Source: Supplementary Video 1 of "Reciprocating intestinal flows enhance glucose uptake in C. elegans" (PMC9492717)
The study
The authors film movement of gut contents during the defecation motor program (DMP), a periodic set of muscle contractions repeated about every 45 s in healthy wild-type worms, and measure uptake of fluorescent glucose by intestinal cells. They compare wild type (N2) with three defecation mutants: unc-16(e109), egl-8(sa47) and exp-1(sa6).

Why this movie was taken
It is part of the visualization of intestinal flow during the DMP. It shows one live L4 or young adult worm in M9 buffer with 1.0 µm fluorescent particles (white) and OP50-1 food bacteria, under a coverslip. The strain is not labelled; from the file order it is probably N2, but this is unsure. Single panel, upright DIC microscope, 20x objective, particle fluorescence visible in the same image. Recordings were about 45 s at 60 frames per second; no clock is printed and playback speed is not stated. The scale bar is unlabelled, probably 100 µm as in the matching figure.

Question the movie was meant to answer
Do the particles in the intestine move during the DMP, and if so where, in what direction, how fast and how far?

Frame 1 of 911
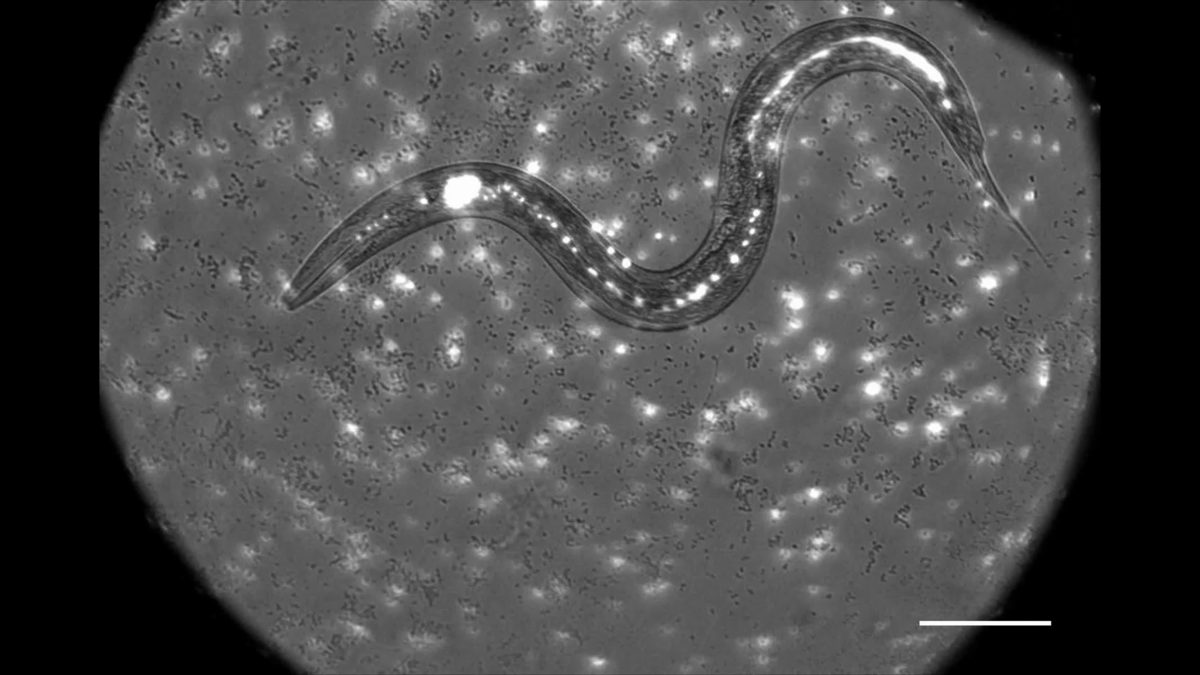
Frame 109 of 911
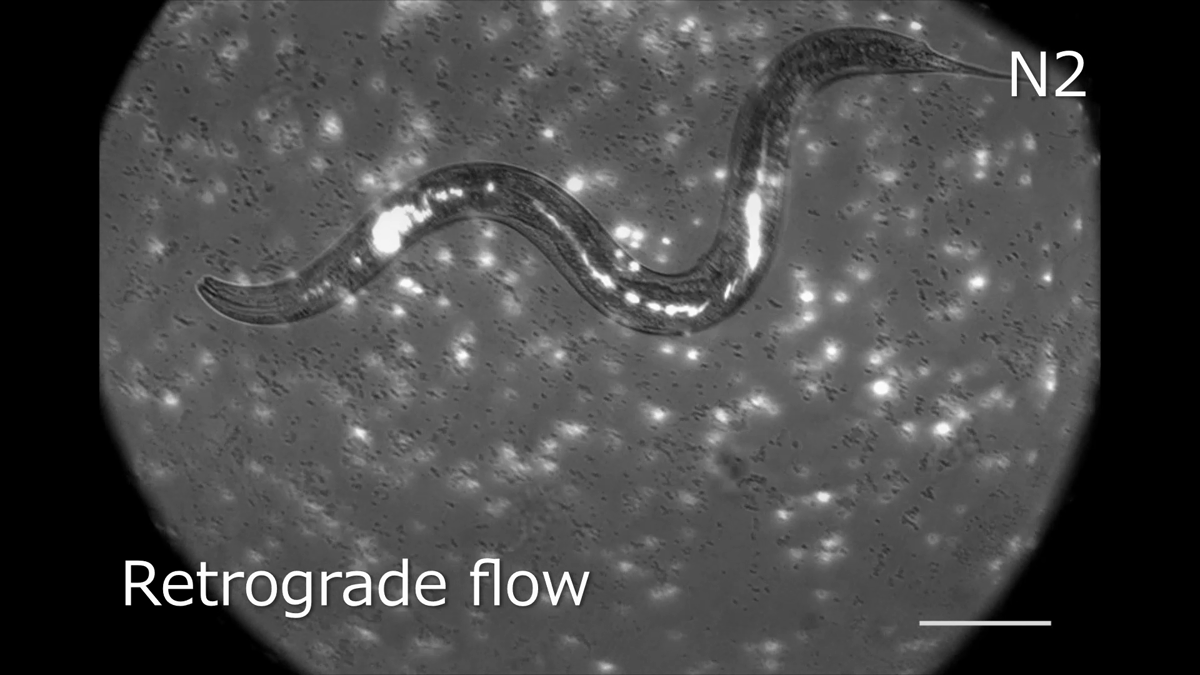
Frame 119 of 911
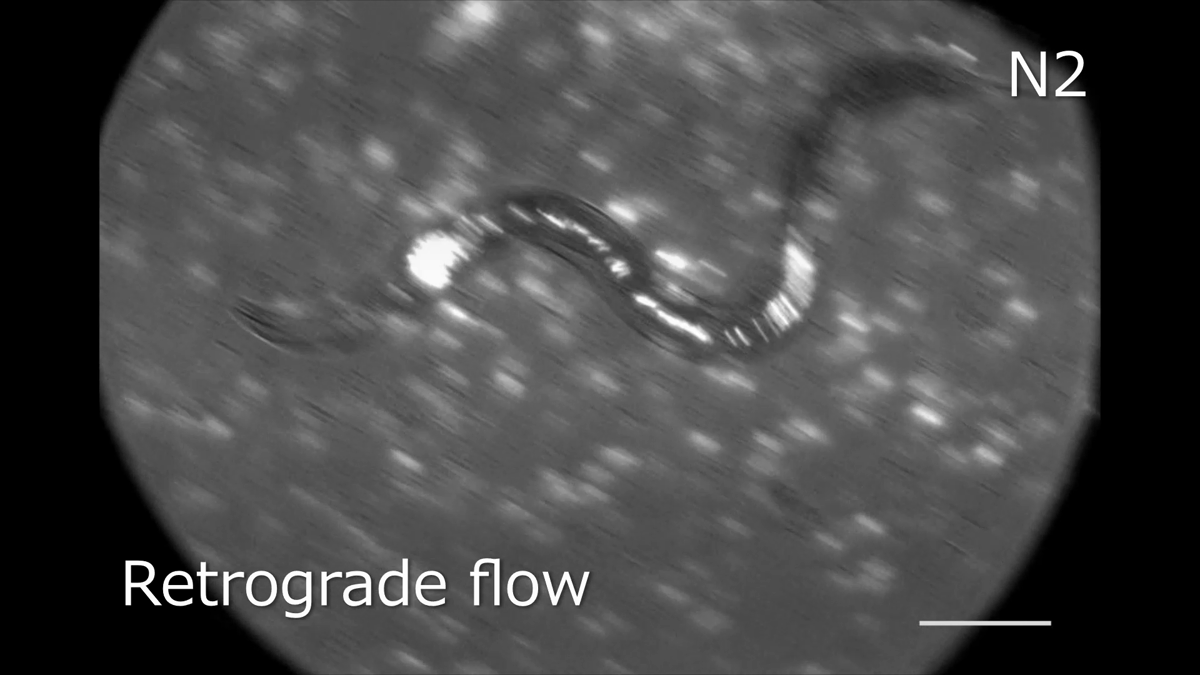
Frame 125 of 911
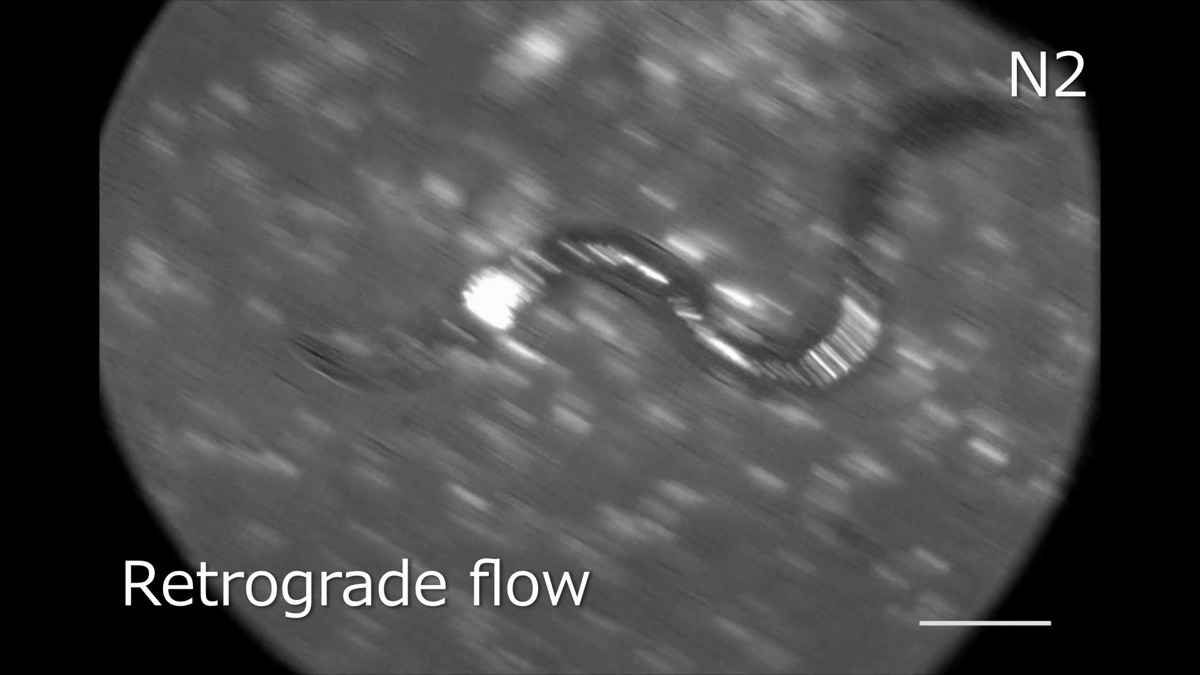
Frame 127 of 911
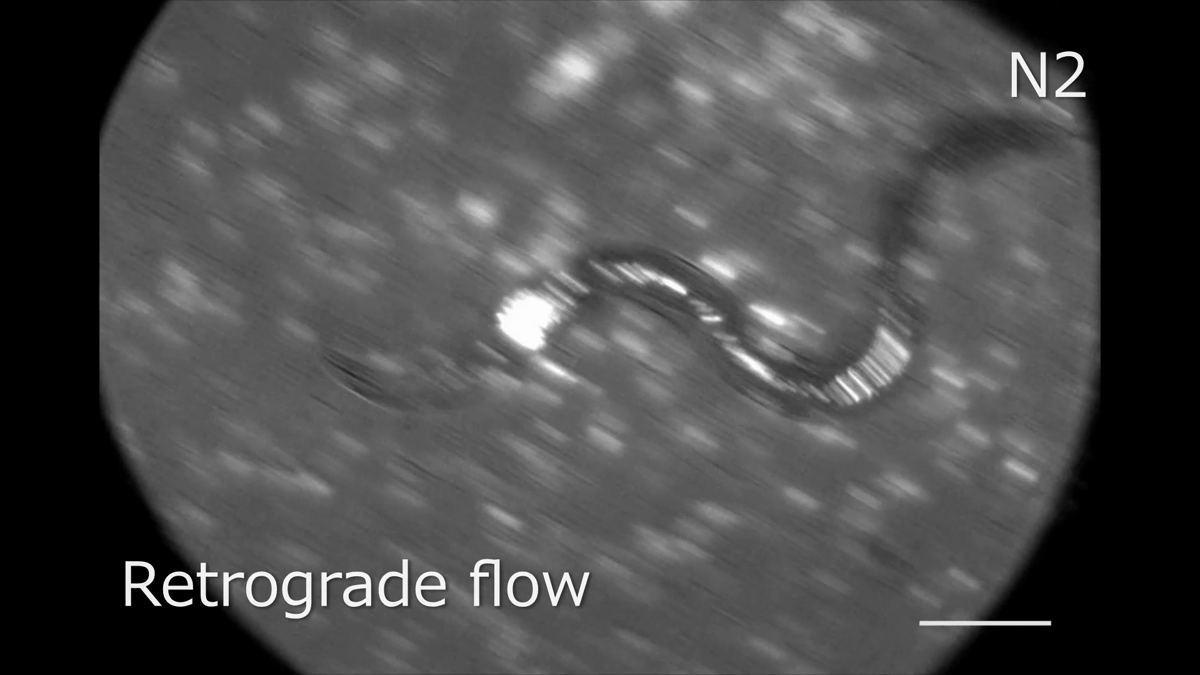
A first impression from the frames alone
The clip may be a single slow-motion motor program of about 5 s, with expulsion in its normal place. My summary treated expulsion as coming long after the back-and-forth flow and possibly as a separate event. The image timing suggests otherwise. Pictures are held about three frames, and during the drift of the field (119-133) debris streaks are about as long as the jump between successive distinct pictures, so these look like consecutive camera exposures. If they were taken at the stated 60 per second, the file spans about 5 s, headward flow ends about 1.1 s after the start, and expulsion falls at about 4 s. Posterior contraction followed a few seconds later by enteric contraction is the known order. Headward push, tailward return, small second reversal and voiding would then be phases of one program, and the steady headward speed would be roughly 360 µm/s if the bar is 100 µm. This weakens my idea that mixing and voiding are separable cycles.

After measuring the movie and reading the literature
Clip is one five-second defecation in slow motion
In this one clip of one worm, the back-and-forth gut flow and the expulsion belong to a single five-second defecation shown at one third of camera speed, as the paper's own timed figure already shows.

What could not be done comes first. There are no raw timestamps, so every second depends on the stated 60 fps; muscle contractions were not scored directly; and an independent clock from Brownian motion was too loose to tell 60 from 20 fps. In movie 2 debris even moved more than free beads should at 60 fps in 3 of 4 sets.

In this one worm and one clip, the evidence still supports the finding. The file holds about 303 distinct pictures, each shown three times. In the five pictures where the fit worked, motion blur is as long as the step between pictures, so the camera was exposing almost continuously and pictures were not dropped there; four fits failed. Streaks cannot set the rate, which is the weak step in the first reader's argument.

At the Methods rate the clip lasts 5.05 s and the pellet appears at 4.00-4.02 s. Figure 4A shows the same worm without feces at 3.95 s and with feces at 4.08 s. A control agrees: the egl-8 pellet appears at 10.80-10.83 s at 60 fps, with the label at 10.82 s. Two movies do not agree so closely: the unc-16 pellet comes at 4.42-4.43 s against 4.20 s, and the exp-1 pellet at about 4.87-4.93 s against 4.70 s. That is 2 of 4 in agreement. A later zero in the figure would explain this, but is untested.

Is anything joined at expulsion? Background debris is continuous across frames 721-725 (correlation 0.977), whereas skipping ten pictures lowers it to about 0.71. A short cut around frames 245-343 cannot be ruled out, because the worm and stage disturb that region. Before expulsion the contents only creep, and the hand-traced gut line lengthens from 749 to 788 px, so no second posterior shortening was seen.

The retreating headward edge moves at 342-435 um/s, which covers the first reader's 360 but lies above most N2 points in Figure 4E. An edge in the lab frame is not a tracked particle, so this is no contradiction of the paper, nor support for its values.

The biology is ordinary. The paper says the program takes about 5 s and recurs every 45 s, and others found 4.5 s between body contractions, with expulsion at the second. The finding usefully corrects the idea that mixing and voiding here are separate cycles. It is not new. The only leftover is that 2 of 4 supplementary movies are slowed threefold.

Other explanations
1) About 45 s decimated to 303 pictures, or another rate near 7 fps: <1%. Against: streak equals step; diffusion would be 6-30 times below free; Fig. 4A printed times.
2) True rate 20 fps, so 15 s: about 1%. Streaks allow it and diffusion does not exclude it; it is excluded by the Methods rate and Fig. 4A labels.
3) Segments joined from separate cycles: <1%. Background debris is continuous across expulsion; a short cut in f245-343 cannot be excluded, though the 4.08 s label leaves little missing time.
4) Second posterior contraction just before f721: about 3%. Traced line lengthened slightly instead of shortening, but by hand in 5 late frames.

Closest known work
PMC9492717 (opened, source): nearest; same worm, sequence and times. Left over: only the playback factor, which I did not see stated.
PMC4657007 (opened, passages): body-length scoring of freely moving L4 worms; 4.5 s between the two body contractions, expulsion concurrent with the second. Same order and interval; no gut particles.
PMC9120479 (opened, passages): pBoc, aBoc, Exp about every 45 s. Neural imaging, not flow.
PMC9374441 (not opened, search abstract only): DMP as ultradian clock.

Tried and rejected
Plain mean-squared displacement of debris: contaminated by local flow. Covariance estimator: good to about threefold only, and high in movie 2. Whole-worm segmentation: failed. Pharyngeal pumping as a clock: no clear cycle seen in f437-485. Splice test in the lower central box: 21 of 302 steps below 0.9, many coinciding with moving or fading labels, so repeated in label-free boxes. Movie 4 bar detection failed, not used. First registration call failed on an argument. Earlier draft said movie 3 was shown unslowed by counting; withdrawn.

